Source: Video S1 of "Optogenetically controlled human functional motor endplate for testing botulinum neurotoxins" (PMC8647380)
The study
The authors grow motor neurons derived from human induced pluripotent stem cells together with immortalized human skeletal muscle cells, as a culture model of the human nerve-muscle system for testing botulinum neurotoxins.

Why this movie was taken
It is part of the basic functional description of the coculture; a companion movie shows myotubes grown without neurons. Motor neuron progenitors were seeded directly over AB1167c4 myoblasts, and the frame label reads Day15. No drug, toxin or light stimulation is mentioned for this movie. It is a single transmitted-light view with no stated fluorescent marker; the pink-grey tint is not described as a signal. According to the paper, such cocultures contain large myotubes, clusters of neuronal cell bodies, and neurites. The methods give 1 min recordings with one image every 300 ms at 37 °C, but the 130 frames here do not clearly match that, so the real timing is uncertain. No clock or scale bar is shown.

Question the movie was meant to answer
Do myotubes cultured with motor neurons show any movement during the recording and, if so, where and with what timing?

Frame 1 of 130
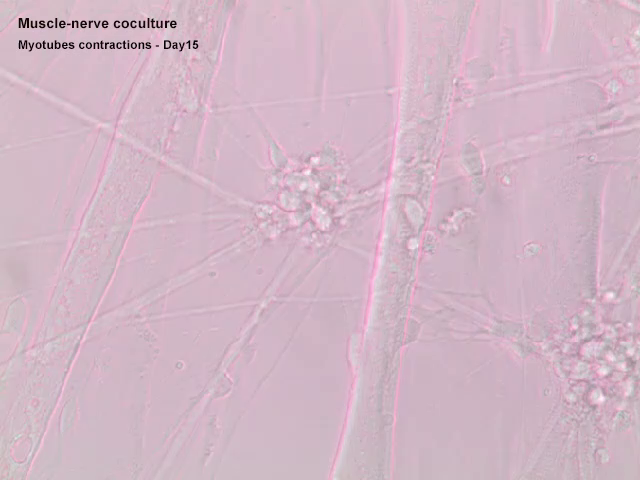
By day 15 the coculture has assembled the two halves of a motor unit: human myoblasts have fused into long, multinucleate myotubes, and iPSC-derived motor neurons have gathered their cell bodies into clumps and sent out neurites. Two broad myotubes run roughly parallel, one of them between two neuronal clusters, and bundled neurites radiate from the clusters and cross both fibres. Small cells, perhaps unfused myoblasts or other support cells, lie against the central myotube.

In a working nerve-muscle pair, a motor neuron spike releases acetylcholine, receptors depolarise the muscle membrane, the sarcoplasmic reticulum releases calcium, and actin-myosin sarcomeres shorten; calcium reuptake then lets the fibre relax. Botulinum neurotoxins block the release step, which is why spontaneous activity matters for this model. Nothing is stimulated here, so any twitch would have to arise within the culture, either from neuronal firing or from the myotube's own excitability.

The myotubes look intact and smooth-edged, with granular interiors, and the neurites look continuous. One still cannot tell rest from contraction, and neurites crossing a fibre show contact at most, not a functional synapse, since transmitted light reveals neither receptors nor release sites. The test is whether fibres shift and recover while the bare dish between them stays put. One fibre moving alone, or several moving together, would say different things about what drives them.

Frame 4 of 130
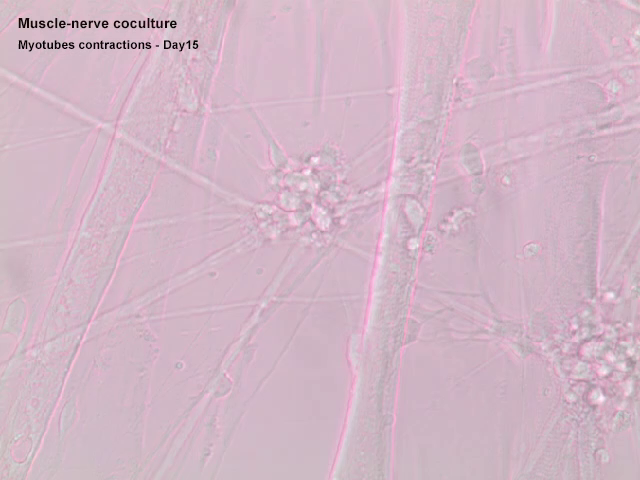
The culture is at mechanical rest over these few frames. Both myotubes keep their edges, width and internal granules in the same places, and the neuronal cluster between them and its neurites hold position. The slight sharpening of texture is image compression, not cell movement. With no shortening to see, the sarcomeres are probably relaxed, with calcium held in the sarcoplasmic reticulum. The neurons could still be firing, because transmitted light does not show spikes or transmitter release that fail to move the muscle.

The earlier count of two myotubes was probably too low: a third, broad and flat one seems to run beneath the second neuronal cluster, and its fine cross-banding is now easier to make out. If those bands are sarcomeres in register, this fibre has assembled the machinery to contract, though banding does not show that it is innervated. This quiet stretch gives a resting baseline for judging any later twitch.

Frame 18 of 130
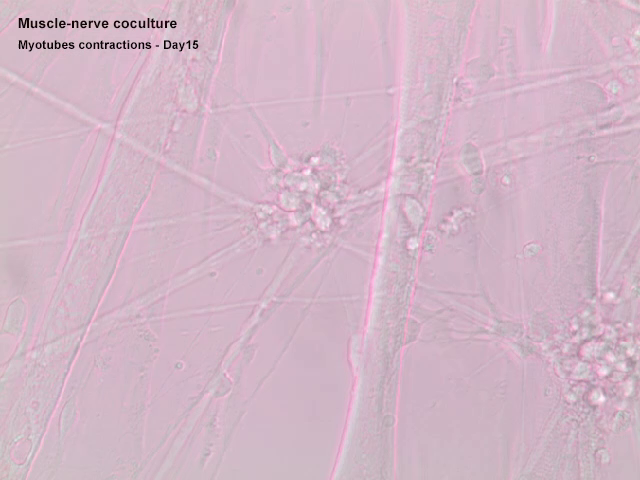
The myotubes stay relaxed from frame 5 through frame 17, and then at frame 18 the first spontaneous contraction begins. The lower stretch of the central myotube, below where the second cluster's processes meet it, jumps within one frame by roughly a fifteenth of the fibre's width, partly along its length and partly sideways. The outer myotube starts sliding along its own axis toward its lower end in the same frame. The bare dish between the fibres does not move, so this is cell movement and not a shift of the whole field.

A step this abrupt after a long still period fits a fast rise in cytosolic calcium that lets sarcomeres pull, as in a twitch. The oval cell and its bright rounded neighbour have only begun to move toward the first neuronal cluster, so the middle of the central fibre lags its lower end.

Two separate fibres starting within one frame suggests a shared trigger, and motor neuron firing is the likely one. Timing alone does not prove it, because electrical coupling between fibres could also synchronise them.

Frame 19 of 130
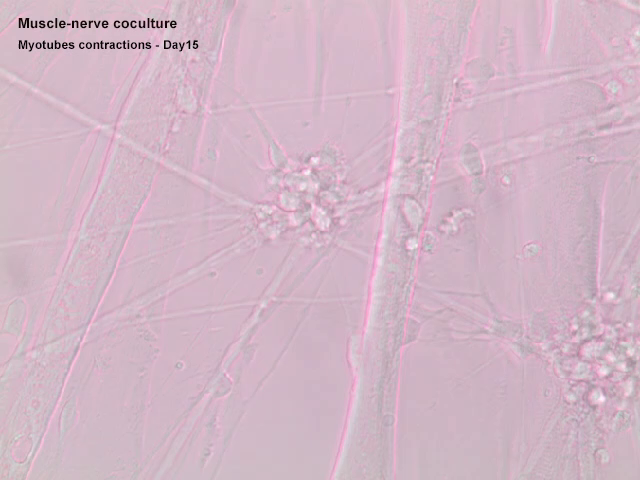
The contraction reaches its peak in the middle of both myotubes at frame 19. The outer myotube has slid farther along its length, by about a twentieth of its width, and the neurite bundles lying across it are carried along. On the central fibre the oval cell and its bright rounded neighbour have moved sideways toward the first neuronal cluster.

The central fibre's motion is not a simple shortening of the stretch in view. Its middle goes one way across the fibre while its two ends swing the other way, as if a slightly bowed fibre were being pulled straight. The lower end is already easing back while the middle peaks, so tension or its release seems to pass along the fibre within about one frame.

The first neuronal cluster shifts a little toward the outer myotube and the second cluster shifts less. Their neurites probably transmit the muscle's pull, since the bare dish stays still. The broad flat fibre also moves, mostly near its upper end, so several muscle cells take part in one event.

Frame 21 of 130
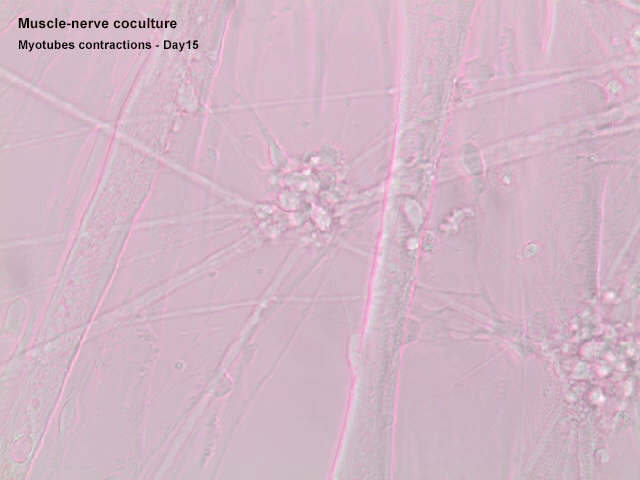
The myotubes are relaxing. The outer myotube has recovered about three quarters of its peak displacement by frame 21, and the lower stretch of the central fibre is essentially back in place. The oval cell and its bright rounded neighbour are returning away from the first neuronal cluster more slowly, about halfway back. The neurites draped across the outer fibre go back with it.

A fast rise over one or two frames followed by a slower, decelerating return is what a twitch should look like. Sarcomeres pull while calcium is high, then calcium is pumped back into the sarcoplasmic reticulum and the stretched attachments and surrounding matrix draw the fibre to its resting length. The transmitted-light view shows only the mechanical part, so the calcium step is inferred.

Because the return follows the same path as the outward movement, the fibre has not slipped or torn free. This is one complete contraction and relaxation, and it makes excitation followed by force a working part of this muscle rather than a possibility.

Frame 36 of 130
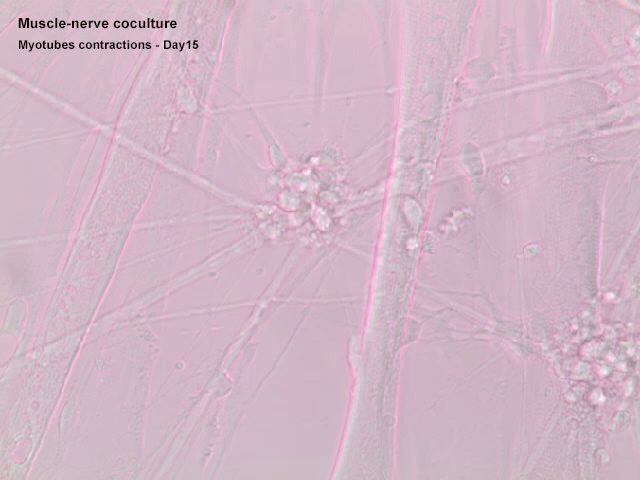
A second contraction starts at frame 35 and is at or near its peak at frame 36. The last of the first twitch fades over the few frames after 21, and the fibres then hold their resting positions through frame 34. The outer myotube again slides along its length toward its lower end, a little farther than the first time. In its lower part the displacement falls off steeply toward the lower end, so that stretch shortens by roughly 2%, which is direct evidence of sarcomere shortening there.

The central myotube repeats its pattern: the lower stretch moves first, then the oval cell and its bright rounded neighbour swing toward the first neuronal cluster. The neurites crossing the outer fibre are tugged, and both clusters give slightly.

The same fibres move in the same directions in the same frame as before, about 17 frames after the first onset. A repeatable, all-together response fits a shared excitatory drive, most likely motor neuron firing, although muscle-to-muscle coupling is not excluded.

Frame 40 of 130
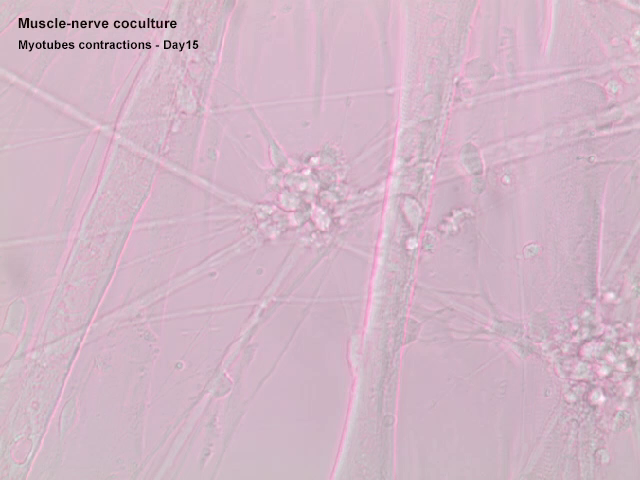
The muscle has entered a burst. The contraction that began at frame 35 relaxes over frames 37 and 38, but before the fibres are fully back at rest a new one starts at frame 39 and peaks at frame 40. The outer myotube's excursion is slightly larger than in the previous two events, and its crossing neurites are pulled with it. The central fibre's lower stretch and then its oval cell repeat the movement toward the peak position.

Onsets only four frames apart, against seventeen frames before, point to two excitations in quick succession. If some calcium or tension is left from the previous twitch, the next one adds to it, which would explain the slightly larger pull. That is partial summation, a guess here because neither calcium nor force is measured.

Both separate myotubes follow the faster pace together. A motor neuron pool firing in a short burst would do this naturally. A pacemaker within one fibre would need a way to reach the other.

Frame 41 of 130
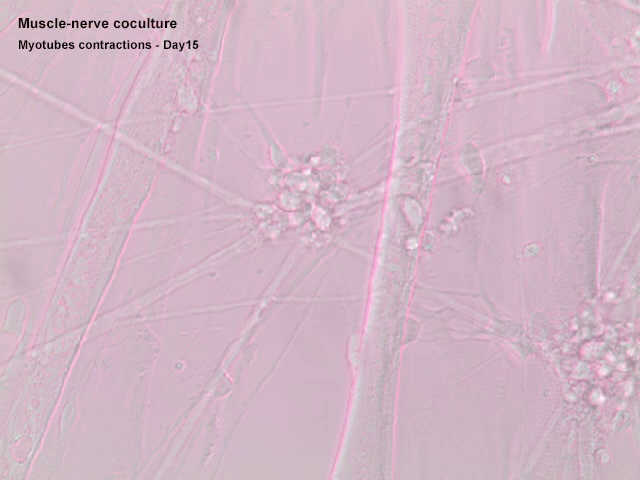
The myotubes are relaxing from the burst's second contraction. In the lower central myotube, the small round body moves back along the fibre toward the oval cell, which is the return from the previous pull and not the start of a new one. The outer myotube has lost about two thirds of its peak displacement in this single frame.

The oval cell and its bright rounded neighbour are still displaced toward the first neuronal cluster, so the middle of the central fibre again lags its lower end. This lag recurs in each event and probably reflects how tension is passed through the fibre and the cells attached to it, though activation spreading along the fibre could contribute.

The neurites over the outer fibre move back with it. The whole field is not drifting, since the bare dish holds still and each fibre returns along its own direction.

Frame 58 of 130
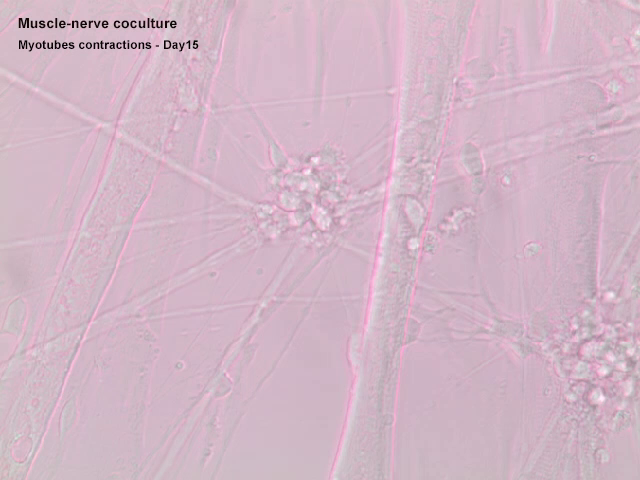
The burst ends with one more contraction, and the myotubes then go quiet. The third pull starts at frame 42, before the fibres have fully relaxed, and peaks in the outer myotube at frame 43. The oval cell on the central fibre reaches its farthest point toward the first neuronal cluster a frame later. Both fibres recover most of the way by about frame 47 and stay at their resting positions through frame 58.

Three contractions with onsets three or four frames apart, then a rest many times longer, is a bursting pattern rather than a steady beat. Clustered firing of a connected neuronal network would produce this, with the pause set by recovery of the network. Slow reloading of calcium stores or inactivation of the muscle's own channels could also impose a pause.

The muscle keeps its full resting position after the burst, so it does not stay contracted. During the quiet stretch, the clusters, crossing neurites and broad flat fibre are still as well, which supports the view that they were being tugged by the muscle.

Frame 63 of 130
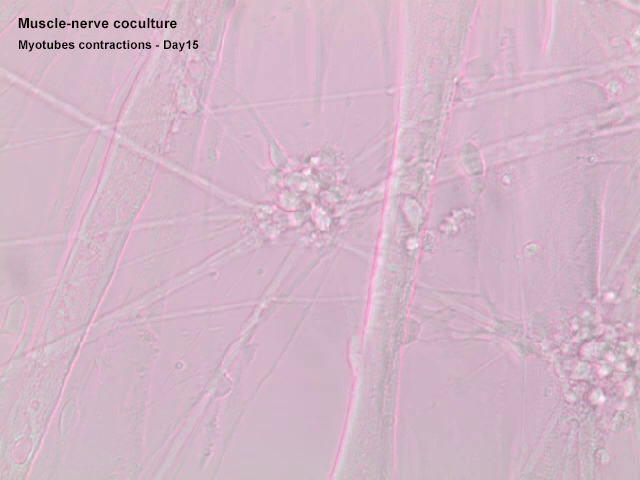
A new contraction breaks the rest: the fibres are still through frame 61, start moving at frame 62, and the outer myotube is at its peak at frame 63. The outer myotube slides along its axis toward its lower end and takes its crossing neurites with it. On the central fibre the lower stretch leads, and the oval cell and its bright rounded neighbour follow toward the first neuronal cluster.

The fibres start within one frame of each other again, about 20 frames after the last onset of the burst. The size and direction match the earlier events, so each excitation seems to recruit the same set of muscle cells in much the same way. That fits stable wiring or stable coupling between them.

The broad flat fibre joins in weakly, with its edge and upper end shifting while its middle barely moves. Its cross-banding fits aligned sarcomeres, but it may be partly active or partly dragged.

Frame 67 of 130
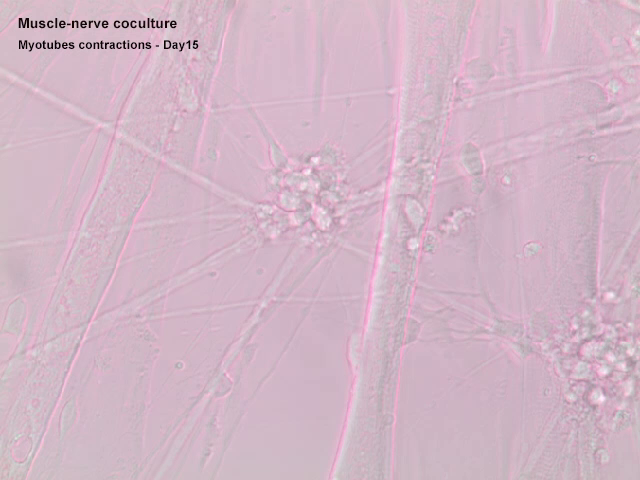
The myotubes relax from the contraction that peaked at frame 63, and by frame 67 they are almost back at rest. The outer myotube returns in large steps at first and then in smaller ones, and the lower central fibre finishes before the middle. The oval cell and its bright rounded neighbour move back away from the first neuronal cluster over these frames, together with the small clump just outside the fibre, which is evidently tethered to it.

The decelerating return is typical of passive recoil as sarcomeres let go. It takes about four to five frames here, as after the first twitch, so calcium removal and elastic recoil seem to run at a steady pace from event to event.

This event came as a single twitch and not a burst. Whatever excites the muscle can therefore fire once or several times in a row, which is more like spontaneous neuronal network activity than a regular muscle pacemaker, though the frames do not exclude either.

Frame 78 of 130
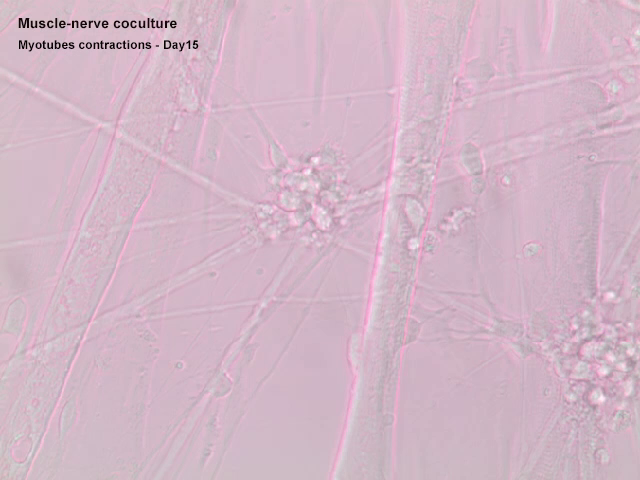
The myotubes rest between contractions from frame 68 to frame 77. The outer and central fibres hold their relaxed positions, and the neurites running from the first cluster to both of them stay equally straight. The oval cell and its bright rounded neighbour on the central myotube stay at the rest end of their travel. Only the lower stretch of the central fibre shows a slight stir at frame 78, too small on its own to call a contraction.

This stillness shows how little the image moves when the muscle is silent, so the earlier displacements stand well clear of it. The neuronal cell bodies keep their arrangement, as expected if they move only when muscle pulls on their neurites.

Resting calcium is probably low and the sarcomeres detached enough to let the fibre lie at its passive length. Whether the neurons are silent now, or firing without bringing the muscle to threshold, cannot be seen in transmitted light.

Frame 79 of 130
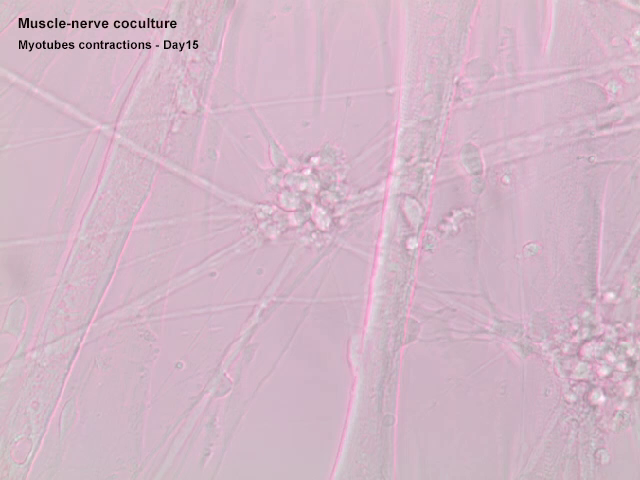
All the main myotubes contract again at frame 79. In a single frame the outer myotube slides along its length by about a fifteenth of its width, and the neurites lying over it are carried along. On the central fibre the oval cell and its bright rounded neighbour jump toward the first neuronal cluster, the lower stretch is pulled toward the lower end and the upper stretch the opposite way.

The central fibre's middle is therefore being stretched between its two halves rather than shortening itself. The strongest sarcomere shortening probably lies nearer its ends, beyond this view, and the sideways step of the oval cell is what a slightly bowed fibre does when pulled straight.

The separate oval cell beyond the flank and the first cluster move only slightly, and the bare dish not at all. A simultaneous start after about 17 frames of rest again suggests a common trigger, probably motor neuron firing.

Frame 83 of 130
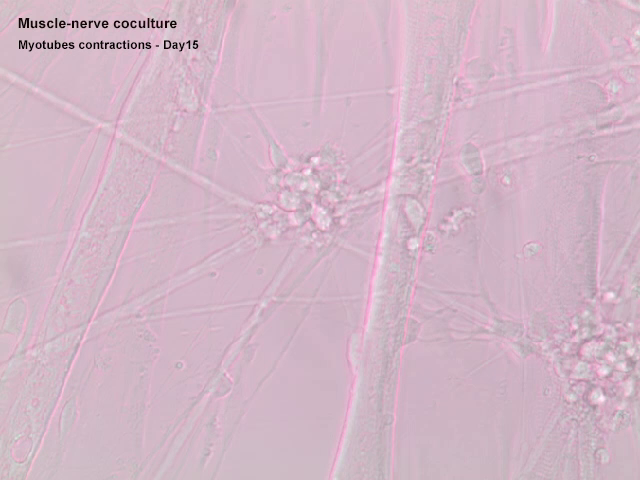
The myotubes relax from the frame 79 contraction and are practically at rest by frame 83. The outer myotube returns steeply and then slowly, with its crossing neurites following. The oval cell and its bright rounded neighbour stay displaced for a frame longer than the lower stretch of the central fibre before moving back away from the first neuronal cluster. The small cell on the central fibre's flank is later still: it swings slightly toward the first cluster and returns as the oval cell does.

This order, lower stretch first and middle later, matches the previous events. It probably comes from passive mechanics, with surface and flank cells following the fibre through elastic attachments.

Reuptake of calcium into the sarcoplasmic reticulum would let the sarcomeres release, and the recoil returns every structure close to its starting point. A full contraction cycle has therefore occurred in more than one fibre, while the trigger upstream remains unseen.

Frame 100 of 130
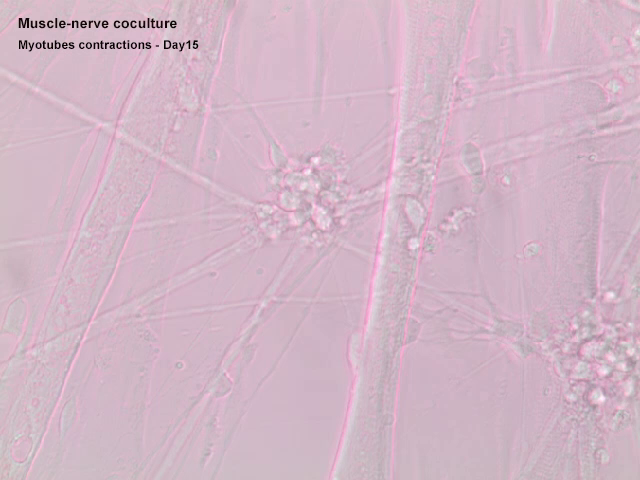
The myotubes rest through frame 100, and this pause is already as long as the gap between earlier events. No fibre makes an abrupt shift. The outer and central myotubes only creep by a small fraction of a twitch, in the direction of relaxation, which could be slow elastic recoil after the last contraction. The oval cell and its bright rounded neighbour drift the same slow way, away from the first neuronal cluster.

The pause shows that excitation is irregular: the muscle contracted three times in quick succession earlier, and now makes no twitch at all. Since it responded fully at frame 79, its contractile machinery has not been lost. What is missing is probably the trigger, either neuronal bursts or the muscle's own excitation.

Crossing neurites, clusters and the broad flat fibre hold still throughout, again moving only when the muscle pulls.

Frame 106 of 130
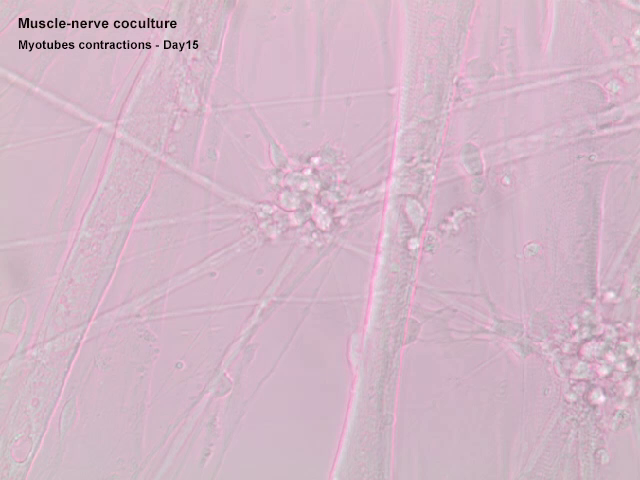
The myotubes stay at rest through frame 106, extending the longest pause so far. The central fibre makes no brief shortening and recovery: its flanks keep their spacing, and the oval cell and its bright rounded neighbour hold position. The small cell on its flank and the flattened bulge on the opposite side also stay level with each other. The processes from the second cluster meet the flank without being tightened. Granules and the faint round body lower down vary only in contrast.

Earlier contractions took about four to six frames to rise and relax, so one of that size could not have slipped by in this stretch. The sarcomeres are therefore probably not receiving enough calcium for visible force. The outer myotube, the broad flat fibre and both clusters also hold still, so whether the neurons are silent or firing without moving the muscle remains unknown.

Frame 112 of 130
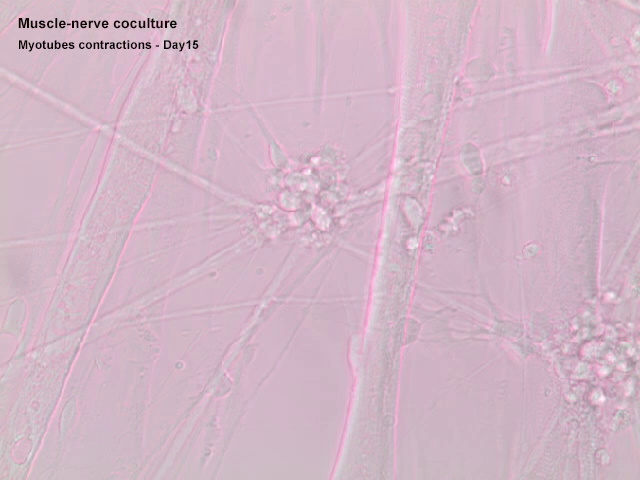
The long pause ends at frame 112, when the myotubes contract together again. They are still through frame 111, and the new event comes about 33 frames after the previous onset. The outer myotube slides along its axis in one frame by about as much as before, carrying its neurites. On the central fibre the oval cell and its bright rounded neighbour step toward the first neuronal cluster, and the clump just outside the fibre goes with them. The lower stretch, with the bulge on its flank, is pulled toward the lower end while the upper stretch goes the other way.

The pull is no weaker after the long rest, so the silence was probably a lack of excitation and not fatigue. The direction and the set of fibres are the same as at frame 79.

The neuronal clusters shift only slightly and the bare dish stays put. The common start suggests that one source, probably the motor neurons, reaches all these fibres.

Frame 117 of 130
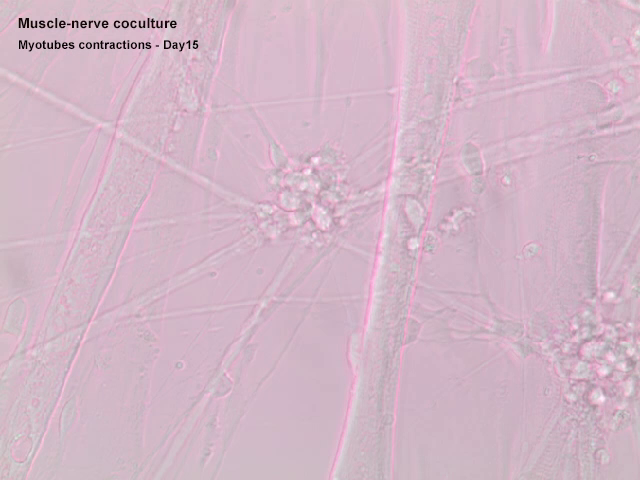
The myotubes relax and are back at rest by about frame 116, staying there at frame 117. The outer myotube recovers quickly, most of the way within two frames. The oval cell and its bright rounded neighbour reach their farthest point at frame 113 and then ease back away from the first neuronal cluster, with the attached clump following. The flank cell swings last and least.

The rise takes one or two frames and the return about four, as in the earlier single events, so the mechanical course of a twitch hardly depends on how long the muscle rested before it. Calcium reuptake and elastic recoil would set that course, not the interval between excitations.

No second contraction follows at once, so this was a single event. The crossing neurites straighten back to their previous line, and both clusters return.

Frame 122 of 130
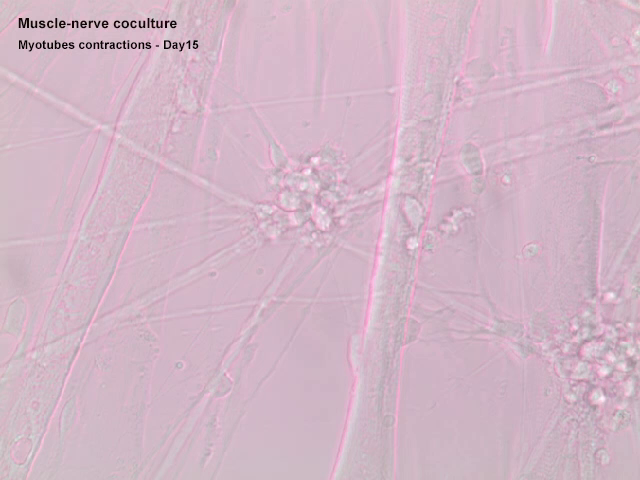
The next contraction begins at frame 121, only about nine frames after the last, and is in full swing at frame 122. The myotubes lie at rest until frame 120. The lower stretch of the central myotube then moves first, with the lower end of the outer fibre. One frame later the middle of the outer myotube has slid along its axis by its usual amount, and the oval cell and its bright rounded neighbour have stepped toward the first neuronal cluster.

This onset falls so that the lower parts of both fibres are clearly caught ahead of their middles. Either excitation starts toward that end and spreads, or the pull is generated there and takes time to drag the rest. The frames do not separate the two.

The shorter interval after a 33-frame gap confirms that the timing is irregular. The neurites over the outer fibre are tugged as before, and the bare dish stays still.

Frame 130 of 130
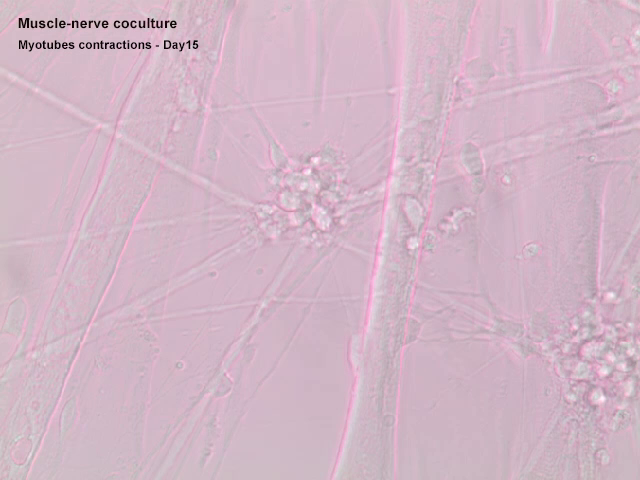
The muscle ends the recording in another burst. The contraction that began at frame 121 is only partly relaxed at frame 124 when a new pull arrives at frame 125. The outer myotube then reaches its largest excursion of the movie at frames 125 and 126, held for two frames. Starting a pull before the previous one has died away could let calcium and tension add up, so this looks like partial summation of two twitches, an inference from movement alone.

The fibres relax most of the way by frame 129. At frame 130 the lower stretches of both myotubes jump again while the middles are just starting, so the movie stops during the rise of one more contraction. The oval cell and its bright rounded neighbour follow the same sequence toward and away from the first neuronal cluster.

The close spacing recalls the burst around frames 35 to 43. Both fibres keep step, which favours a common source such as bursting motor neurons. Showing that would need recording from the neurons, or blocking transmission in this field.

